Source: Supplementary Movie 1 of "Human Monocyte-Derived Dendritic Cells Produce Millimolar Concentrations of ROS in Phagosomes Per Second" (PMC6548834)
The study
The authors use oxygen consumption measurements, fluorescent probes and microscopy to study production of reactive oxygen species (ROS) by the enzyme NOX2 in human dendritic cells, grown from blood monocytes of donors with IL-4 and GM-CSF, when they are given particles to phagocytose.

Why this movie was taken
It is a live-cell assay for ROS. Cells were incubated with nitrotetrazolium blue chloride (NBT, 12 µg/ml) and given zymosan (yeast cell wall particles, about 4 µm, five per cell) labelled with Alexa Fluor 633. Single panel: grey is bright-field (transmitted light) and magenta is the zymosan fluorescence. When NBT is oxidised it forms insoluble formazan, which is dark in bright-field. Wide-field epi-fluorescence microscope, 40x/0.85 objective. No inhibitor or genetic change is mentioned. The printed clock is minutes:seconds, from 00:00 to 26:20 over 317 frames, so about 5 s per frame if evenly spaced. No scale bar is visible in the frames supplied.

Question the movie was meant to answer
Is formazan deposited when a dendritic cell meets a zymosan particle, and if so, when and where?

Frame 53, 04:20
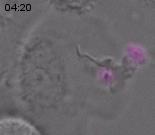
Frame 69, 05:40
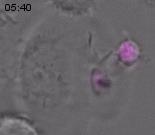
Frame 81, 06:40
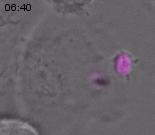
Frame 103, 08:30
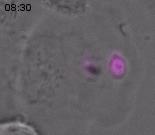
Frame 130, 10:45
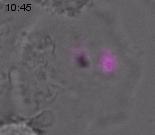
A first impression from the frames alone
One cell deposits formazan on one particle while its partner stays clean, even when the two nearly touch. Seen: both particles arrive together at the same margin. The smaller gains a dark patch from about frame 53 to 65 and keeps it to the end. The larger shows no convincing patch by frame 317, despite being carried to the same perinuclear area. Known: NOX2 assembles on individual phagosomal membranes, and superoxide crosses membranes poorly. Inference: output is decided per particle, for example by whether a fold enclosed it early, by oxidase loaded while the cup formed, or by NBT trapped at closure. The larger particle was also away from the cell centre during the brief active window, so a time-limited cell-wide state could explain the difference too.

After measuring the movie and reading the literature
One yeast particle stains, its neighbour hardly does
In one human immune cell that picked up two yeast particles together, the dark stain that reports reactive oxygen formed within about a minute on one particle, while the other showed, once its own optical outline had faded, no more than about a quarter as much up to the end of the movie.

This is one pair of particles in one cell, and no test of cause can be run: there is no sealing stain, tagged oxidase, focal stack, inhibitor control or second movie.

Two zymosan particles land together at the margin of a dendritic cell. A fold passes between them at frames 40-50 and the larger, outer one (B) is displaced. The smaller, inner one (A) then darkens, from 10% to 90% of its first plateau in about 75 s, while B is far off. A keeps gaining slowly to the end.

B does not follow. Ruffles surround it at about frames 66-84. It then shows a dark ring and spot that reach up to two thirds of A's excess darkness in frames 85-115, which counts against a clean B until one sees it fade to baseline by frames 171-230 at all three disc sizes. I read the ring as refraction. In frames 171-200 a deposit one fifth of A's would have shown. After frame 230 B darkens again, to 0.13-0.24 of A by the last window, while coming back into focus. So B holds at most about a quarter of A's stain at the end, and 'stays clean' should be read as 'much less'.

The first reader's explanations fare unequally. Free dye trapped at closure is too little by about a thousand-fold (an estimate from uncalibrated grey levels and assumed constants). Unless NBT was bound to particle or cell, medium must have reached the active oxidase, in line with assembled NOX2 on unclosed cups. A brief cell-wide window fits A's early steep rise but not its slow later gain. A local difference in oxidase or dye access is my best account, at about 0.45. The main rival is that B was never sealed inside. Size, coating and a slow, weak response in B remain open.

The paper, all of whose figures I opened, does not mention the partner. It reports one value per donor, and its supplement shows about a quarter of early phagosomes lacking gp91phox, so an oxidase-poor phagosome is expected. The nearest paper I opened found weaker ROS-probe signal in a subset of neutrophil phagosomes that may be unsealed; cell, probe and probable direction differ. What is new is only this live pair. Scoring formazan per particle in many two-particle cells, with an accessibility stain and a tagged subunit, would test it.

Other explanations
1. B never truly internalised, held on the surface, with superoxide or product lost to medium. For: B's focal height changes; no outside stain. Against: ruffles wrap it and it moves inward with A, though surface transport could do that. About 0.25.
2. Cell-wide active window over before B was wrapped. For: A's steep rise ends at about frame 65. Against: A goes on gaining slowly (0.158 to 0.214); the paper reports NBT conversion for at least 25 min and ROS for about 10 h, but as averages or population data. About 0.1.
3. Particle difference (size, coating, bound NBT). For: B is larger; zymosan volumes vary from about 16 to 66 cubic um. Against: no data. About 0.1.
4. Delayed or weaker deposit on B (slow, not absent). For: rise after frame 230. Against: coincides with refocusing. About 0.1; it overlaps with the main explanation as a matter of degree.
5. Equal deposit hidden by optics or overlay. Against: spike-in test and near-zero excess in frames 171-230 at three radii. Under 0.03.
6. Free NBT trapped at closure sets the amount. Against: too little by about 1,000-fold (estimate). Under 0.05.

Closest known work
Nearest: PMC12444860 (opened by passages). A subset of neutrophil phagosomes (about 12% pulse in PI3K activity) may remain unsealed, and pulsing ones do not gain CellROX. Same: ROS-probe signal differs by phagosome and sealing is offered as a reason. Different: neutrophils, bacteria, another probe. Their unsealed phagosomes had less signal, whereas I infer that an open cup favours NBT staining, so the direction differs.
PMC6548834 (source, opened): same cells and assay, a gp91phox-negative fraction; no comparison within a cell.
PMC5399780 (opened by passages): same cell type; gp91phox intensities of individual phagosomes by immunostaining; no live ROS.
PMC3814946 (opened by passages): review stating microscopy can find differences between phagosomes within one cell.
Left as new: one live example of unequal formazan on two zymosan particles taken by one dendritic cell. Not found in ten searches, which cover titles and abstracts only.

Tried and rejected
Whole-disc rise on B after frame 230 (peak 0.7-0.8): spill from A's deposit 17-20 px away, so the half facing away from A was used; a smaller rise of 0.035 remains. B's dark ring at 81-115 as formazan: rejected because it fades to baseline, with the caveat given. Overlay hiding a deposit: rejected, as B nearly vanishes in green while strongly magenta and spikes are recovered. Shared deposit: rejected, A's formed while B was far away. Fluorescence loss as an independent second readout: downgraded, since A's signal recovers late. Global contrast gain as the cause of late darkening: contrast of neighbouring cells shows no consistent rise.

